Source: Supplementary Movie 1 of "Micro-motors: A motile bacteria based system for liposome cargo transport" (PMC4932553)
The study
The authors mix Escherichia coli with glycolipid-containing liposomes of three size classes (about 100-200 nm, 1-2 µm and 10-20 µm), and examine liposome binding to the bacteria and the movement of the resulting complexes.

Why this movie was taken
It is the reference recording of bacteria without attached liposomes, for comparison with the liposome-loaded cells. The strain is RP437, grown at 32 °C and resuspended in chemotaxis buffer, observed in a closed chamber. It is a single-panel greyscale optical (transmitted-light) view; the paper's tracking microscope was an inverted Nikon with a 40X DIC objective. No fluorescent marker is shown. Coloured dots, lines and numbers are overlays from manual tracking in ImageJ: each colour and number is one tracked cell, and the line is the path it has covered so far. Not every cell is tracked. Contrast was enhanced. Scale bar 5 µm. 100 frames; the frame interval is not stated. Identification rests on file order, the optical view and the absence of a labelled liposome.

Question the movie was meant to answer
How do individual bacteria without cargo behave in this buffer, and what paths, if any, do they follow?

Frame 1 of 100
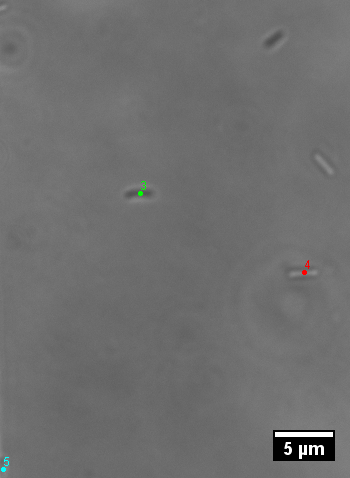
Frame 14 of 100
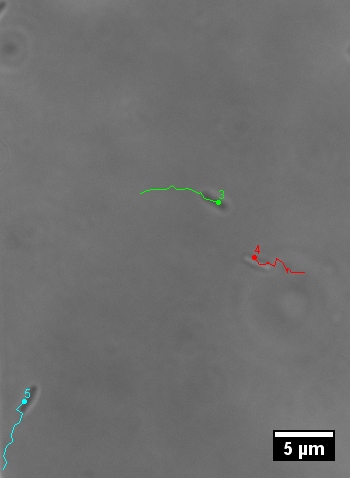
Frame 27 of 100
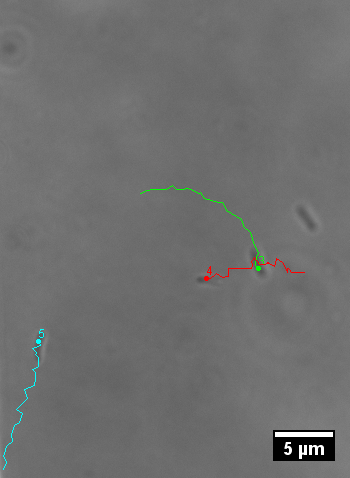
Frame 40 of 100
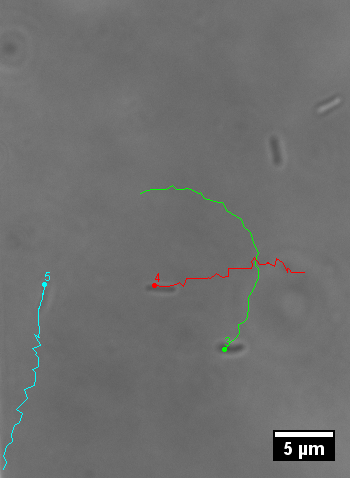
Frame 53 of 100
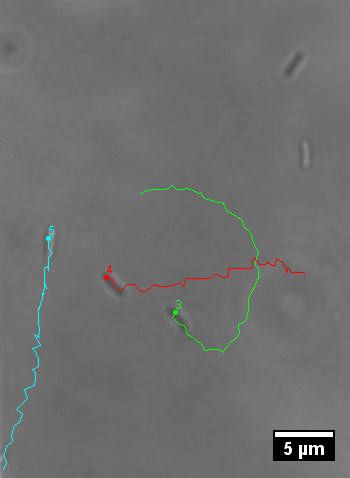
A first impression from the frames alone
Opposite circling senses within one focal view, difficult to explain in a deep chamber. Seen: cell 3 turns clockwise at about 5° per frame during its long arc, while the bright border cell turns counterclockwise at about 6-7° per frame on a circle of similar size; both look reasonably sharp. Established: near one solid wall E. coli circles in one sense, so opposite senses viewed from one side usually mean opposite walls or a different kind of boundary. Inference: two walls would both have to lie near the focal depth, implying a very thin gap. Otherwise an air interface, adsorbed material that changes wall slip, or an unusual bundle must reverse one group. The background says only that the chamber is closed.

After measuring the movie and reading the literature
Bacteria circle oppositely at two focal depths
Some bacteria in this movie turn clockwise and others counterclockwise, and in the few cells that can be followed the dark-looking ones mostly turn one way and the bright-looking ones the other, as expected, though not proved here, if they swim along the floor and the ceiling of a very thin liquid layer.

First, the limits. The test that would decide the cause, a z-stack with both walls marked, cannot be run on this file, and no other movie of the paper that I opened can stand in for it (0 of 4). What follows separates what is seen from what is inferred.

Escherichia coli swimming beside a solid wall circles in one sense as seen from the liquid (established; PMC4438609). The first reader saw two senses in one field.

Seen: the observation holds. Segmented afresh, cell 3 turns clockwise at about 5 degrees per frame in frames 1-60 and the bright border cell counterclockwise at about 6-7 in frames 37-62. Other estimators agree, as do the authors' manual dots where a cell has them. The border cell seems to circle with a period near 56 frames, if it is the same cell returning.

Also seen, and not noted by the first reader: cells are either dark or bright, at two contrast levels. All 6 settled segments with a sense that holds, from 5 cells, sort as dark clockwise and bright counterclockwise. Cell 4 changes from bright to dark in about frames 16-26 and from counterclockwise to clockwise around then. In short windows the rule holds in 11 of 12 dark and 4 of 5 bright. Against it: dark cell 3 shows no clockwise sense after its tumble, early cell 5 has no steady sense, the top dark cell is undecided, and cell 5 changes contrast without a clear reversal. With so few cells chosen after looking, a perfect split is weak evidence.

Inferred: in transmitted light the two contrasts are the two sides of focus. A defocus model with assumed optics puts the groups some 2-6 um apart. The simplest account is a thin layer with cells on floor and ceiling, which mirror each other's sense when viewed from one side. I give it 0.7. This supports the reader's thin gap, and makes an air interface, slip patches or unusual bundles unnecessary. Patches are disfavoured where dark and bright paths nearly touch (1.4-1.6 px), but not at the border cell, which stays 25 px or more from any dark track. Cell-to-cell variation at one height is the main rival: 14% minority turning was measured at an air interface (PMC5822344).

The paper says bacteria in this movie moved CW and CCW; Fig. 4A plots two of the tracks, Fig. 3D shows both contrasts, and Supplementary Table 2 gives speeds only. I found no link to walls in the passages read. Real, ordinary and already known in kind.

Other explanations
1. Both senses at one height from cell-specific geometry or reversal: about 0.12. For: few cells, the undecided segments, 14% minority sense reported at an air interface. Against: two contrast levels, 6 of 6 settled segments sorted by contrast, joint change in cell 4.
2. Curvature by chance in run-and-tumble, away from walls: about 0.08. For: cell 5 and late cell 3. Against: border cell's long turn, long steady arcs.
3. Patches of different slip on one wall: about 0.03. Against: opposite contrasts occur at nearly the same x-y position (1.6 px for bright cell 4 and dark cell 3; 1.4 px for bright cell 5 and dark cell 4). This does not cover the border cell, which stays 25 px or more from any dark track, so a patch there is not excluded.
4. One solid wall and one clean air interface: about 0.05. By inference the slip flip and the viewing flip cancel, giving one screen sense, so it predicts the wrong result.
5. Tracking or display artefact: about 0.02. Segmentation and manual dots agree.

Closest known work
Nearest: PMC4438609 (passages opened): E. coli circles CW at a solid boundary and CCW at a liquid-air interface; sense depends on slip. Same: boundary sets the sense. Differs: simulation, single surface.
PMC5822344 (passages opened): single E. coli at an air-liquid interface mostly CCW, 14% CW; summarises CW at solid walls. Differs: one interface.
PMC13078776 (passages opened): CW circling on the bottom of lanes. Differs: bottom only.
PMC7214458 (abstract only): confinement in narrow channels.
Left as new: only the use of contrast polarity to sort turning sense in this field; my searches were few and open-access only.

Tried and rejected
- Movie 5 as a test: attached cells, free passes too short.
- Turning rate from border passes 1 and 3: edge clipping.
- Turning rate of cell 3 after frame 60 in a check: unwrapping failure, replaced by a check.
- An earlier statement that the right-hand dark and bright cells overlap in x-y: withdrawn, they stay 25 px apart.
- An earlier statement that early cell 5 bends steadily CCW: withdrawn, sign depends on window.
- Speed in um/s: no frame interval, conflicting scale bars.
- 'Both look reasonably sharp', taken as same height: rejected as a guide, since contrast is opposite.

